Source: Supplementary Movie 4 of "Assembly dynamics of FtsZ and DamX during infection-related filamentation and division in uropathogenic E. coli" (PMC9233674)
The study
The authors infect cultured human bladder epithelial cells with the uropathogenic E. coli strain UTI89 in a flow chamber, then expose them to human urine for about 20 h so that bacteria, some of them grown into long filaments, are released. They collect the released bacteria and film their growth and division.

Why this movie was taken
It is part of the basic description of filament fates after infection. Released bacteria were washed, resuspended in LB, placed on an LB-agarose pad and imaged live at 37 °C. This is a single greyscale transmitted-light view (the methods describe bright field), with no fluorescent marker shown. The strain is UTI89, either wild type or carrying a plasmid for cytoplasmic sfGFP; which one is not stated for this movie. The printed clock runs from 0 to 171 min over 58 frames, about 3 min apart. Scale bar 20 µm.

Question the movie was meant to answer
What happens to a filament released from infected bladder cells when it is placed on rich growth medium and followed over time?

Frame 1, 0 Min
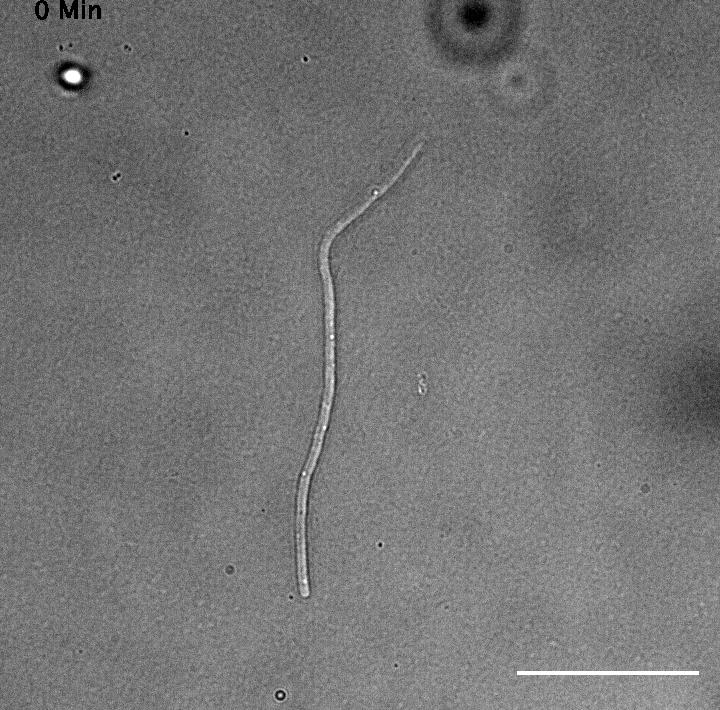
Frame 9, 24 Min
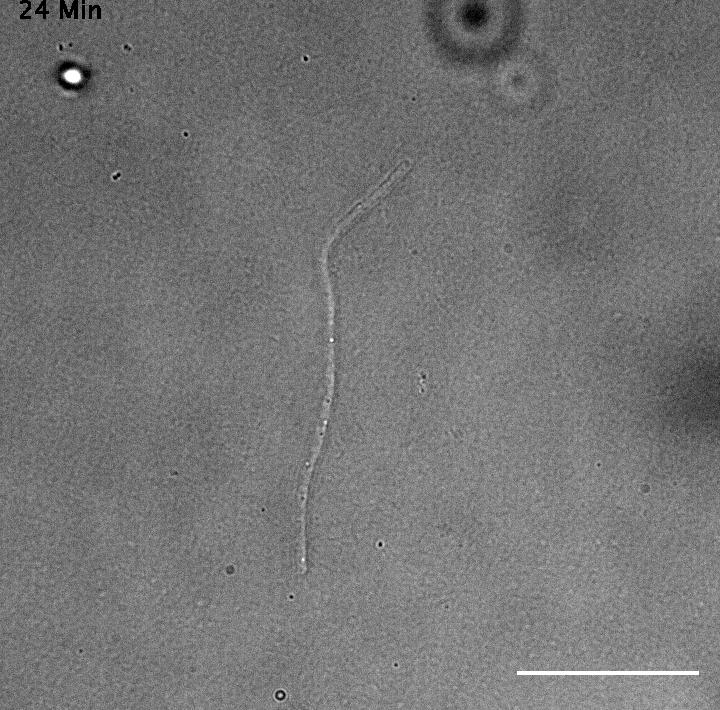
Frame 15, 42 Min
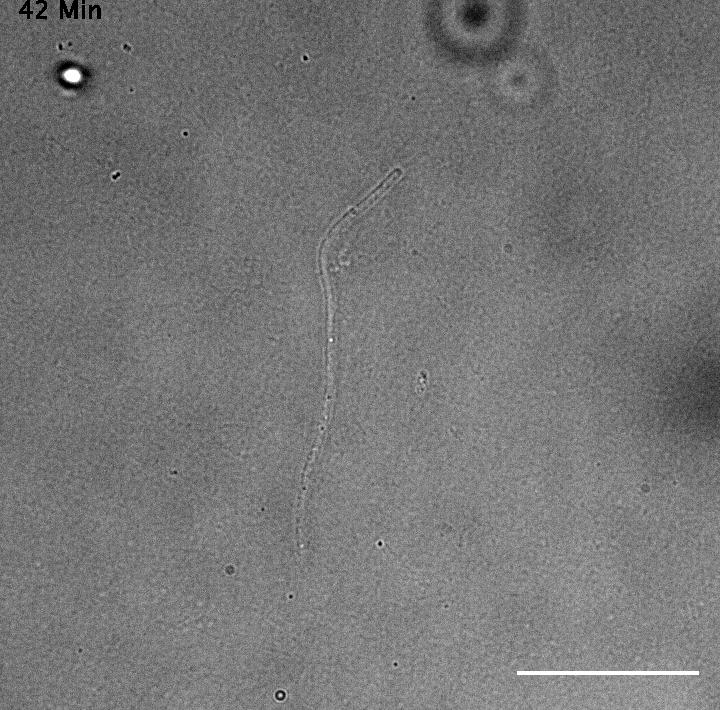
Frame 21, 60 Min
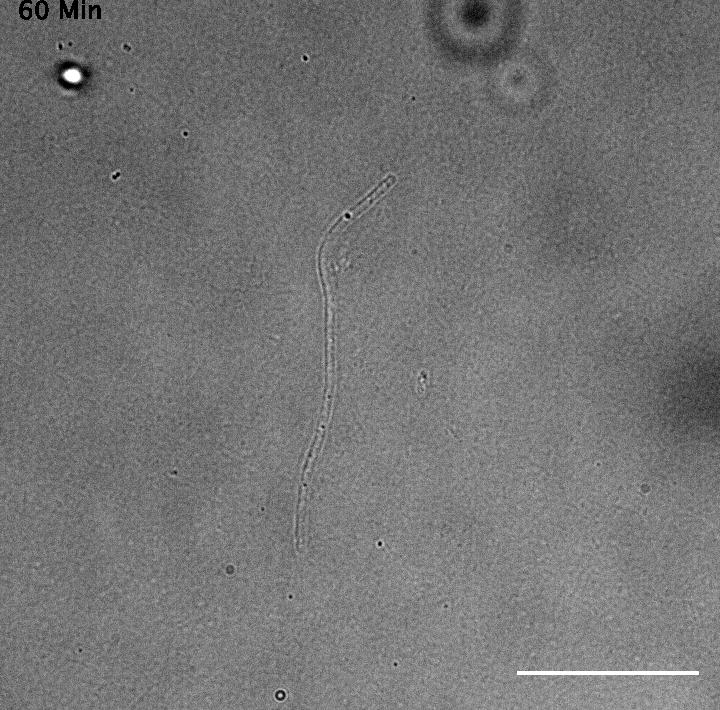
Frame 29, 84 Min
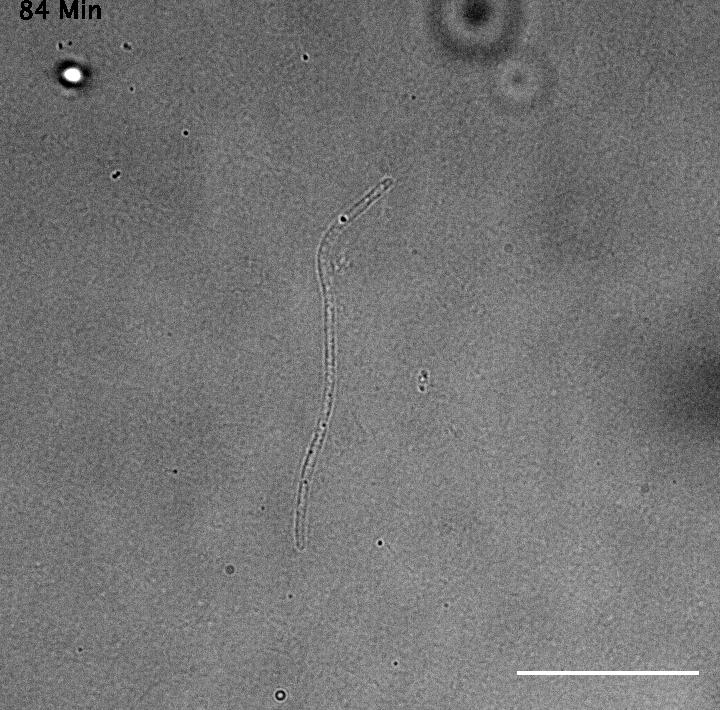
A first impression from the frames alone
Slow, nearly linear contraction that starts before any visible rupture and is not accelerated by blebbing. Seen: the filament shortens from about 54 to 49 µm in 24 min and to about 45 µm by 42 min, close to 0.2 µm/min throughout, and the appearance of blebs at 27-33 min does not change the rate. Established: a torn E. coli envelope usually loses turgor within seconds, and the stretch released by turgor loss alone is about 10% (PMC8418109), against about 17% here. Inference: either pressure drains through a very small or partly resealing leak over tens of minutes, or the wall shortens in two phases, first losing turgor and then losing the mechanical support of outer membrane and cytoplasm. A gradual death of this kind differs from explosive lysis.

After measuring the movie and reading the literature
One dying bacterial filament shrinks as it fades
One long E. coli filament released from infected bladder cells shortened by almost a fifth over about an hour while its contents faded from view, instead of bursting at once; why it did so was not tested.

This concerns one filament. No dye, pressure test or cytoplasmic marker was applied to it, so the cause of its shortening is untested.

The contraction itself is real. After removing drift, the filament goes from about 55 µm to 50 µm at 24 min, 46-47 µm at 42 min and 45 µm by 84 min, then stops. Granules inside it converge on a nearly stationary one, and the two halves shorten by 19% and 17.5%, which tilted or blurred ends would not produce.

The first reader's description holds in part. Within frames 1-15, automatic lengths fit a line best but lengths read by eye prefer a sigmoid, so linearity is unsettled; over the whole event a line fails and the time constant is near 30 min. Extruded material is faint by 18-21 min, earlier than stated. Whole length shows no firm acceleration then. Four lower-arm granules move fastest at frames 9-11, but the one upper-arm granule does not. About 3 µm is lost before or as material becomes visible, but contrast is falling from the first frames, so 'before visible rupture' does not mean before damage.

Contrast and length correlate at 0.99. That is weak evidence of cause. Contrast falls in steps, one debris patch dims between frames 1 and 2, and a granule changes polarity when the filament is disturbed, so height contributes. The filament nevertheless ends as a translucent shell.

My preferred account is slow leakage with elastic recoil of the wall, at about 0.65. The 18-19% contraction, 22-23% extension over the ghost, lies between published values for turgor loss (9.6%) and detergent lysis (37.2%). Two mechanical phases are not excluded but no break is resolved.

The other movies do not repeat it at this size. In SM5, one of three filaments retracts by 1.7 µm before propidium iodide enters, and the other two shorten 1-2%. One SM1 filament turns to ghost within one or two 5-min frames. Slow shrinkage should therefore not be generalised.

The paper uses this movie as its example of lysis during imaging. I found no shortening reported in the passages read or in Figs 1-2 and Supplementary Figs 2-3; Supplementary Fig. 4c was known only by caption. The nearest opened paper, PMC8418109, already shows this recoil under imposed shock and detergent. What is left is an hour-long time course in one untreated, infection-released filament: a new case of a known kind, of modest interest.

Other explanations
1. Two mechanical phases (turgor, then outer membrane/cytoplasm support). For: size exceeds turgor-only release; in 1 of 3 SM5 filaments the tip retracts before dye entry. Against: no mechanical break resolved; two-segment fits over frames 1-42 break at 42-45 min, where shortening ends, and lose to a sigmoid; the eye lengths over frames 1-15 break at 33 min (-0.24 to -0.135), a slowing, and also lose to a sigmoid. Probability 0.17; not excluded.

2. Hyperosmotic water loss such as a drying pad. For: gradual shortening. Against: contrast falls rather than rises, material appears outside; washed in PBS, resuspended in LB. Medium osmolality was not measured. Probability 0.05.

3. Tilt, focus or drift as the main cause. For: the filament's height varies, lower tip faint in frames 12-20. Against: internal granules converge after drift removal. Probability 0.04 for the shortening; larger for part of the contrast loss.

4. Wall digestion or active shortening during death. Not testable. Probability 0.09.

5. Intact envelope, pressure lost without leakage. The early contrast fall speaks against it but is not decisive; counted within 1 and 4.

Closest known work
Nearest opened: PMC8418109 (passages). E. coli shortens on turgor loss (9.6%) and further on detergent lysis (37.2% relative to lysed wall). Same: wall recoil on losing pressure and membranes. Differs: imposed shock and detergent, short cells. Left as new: an hour-long time course in one infection-released filament without added drug or detergent.

PMC3869158 (opened, a check, passages): E. coli lacking mechanosensitive channels either bursts in under 200 ms or leaks GFP over 10-20 s, some resealing. Same: leak versus burst. Differs: seconds; no length curve in passages read.

PMC8372035 (opened, a check, passages): beta-lactam lysis; model of turgor falling over about 100 s with volume loss; sorbitol shortens cells about 7%. Differs: drug bulges, faster.

PMC9233674 (source, opened): same movie, shortening not found reported.

PMC6089221 (id recalled, meant to be the outer-membrane load-bearing paper): not available, unchecked. PMC11612287: search result only.

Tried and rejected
Tip tilt or drift as cause of shortening (granules converge). A line for the whole event. A clean break at the bleb (not found; 4 of 5 moving granules scored, all lower-arm, peak at frames 9-11, the upper-arm one does not). The late automatic step in the SM5 inset (577 to 566 px) was discounted because a dim greenish cap remains beyond it. C and D are noisy early and were not scored; A jumps 7 px at frame 5 and H may slide, so neither was used for strain. Not done: contour length after the filament is displaced at frames 49-51, SM1 ghost length (leaves the field), cell width (edge optics change with contrast). Searches found no direct match.

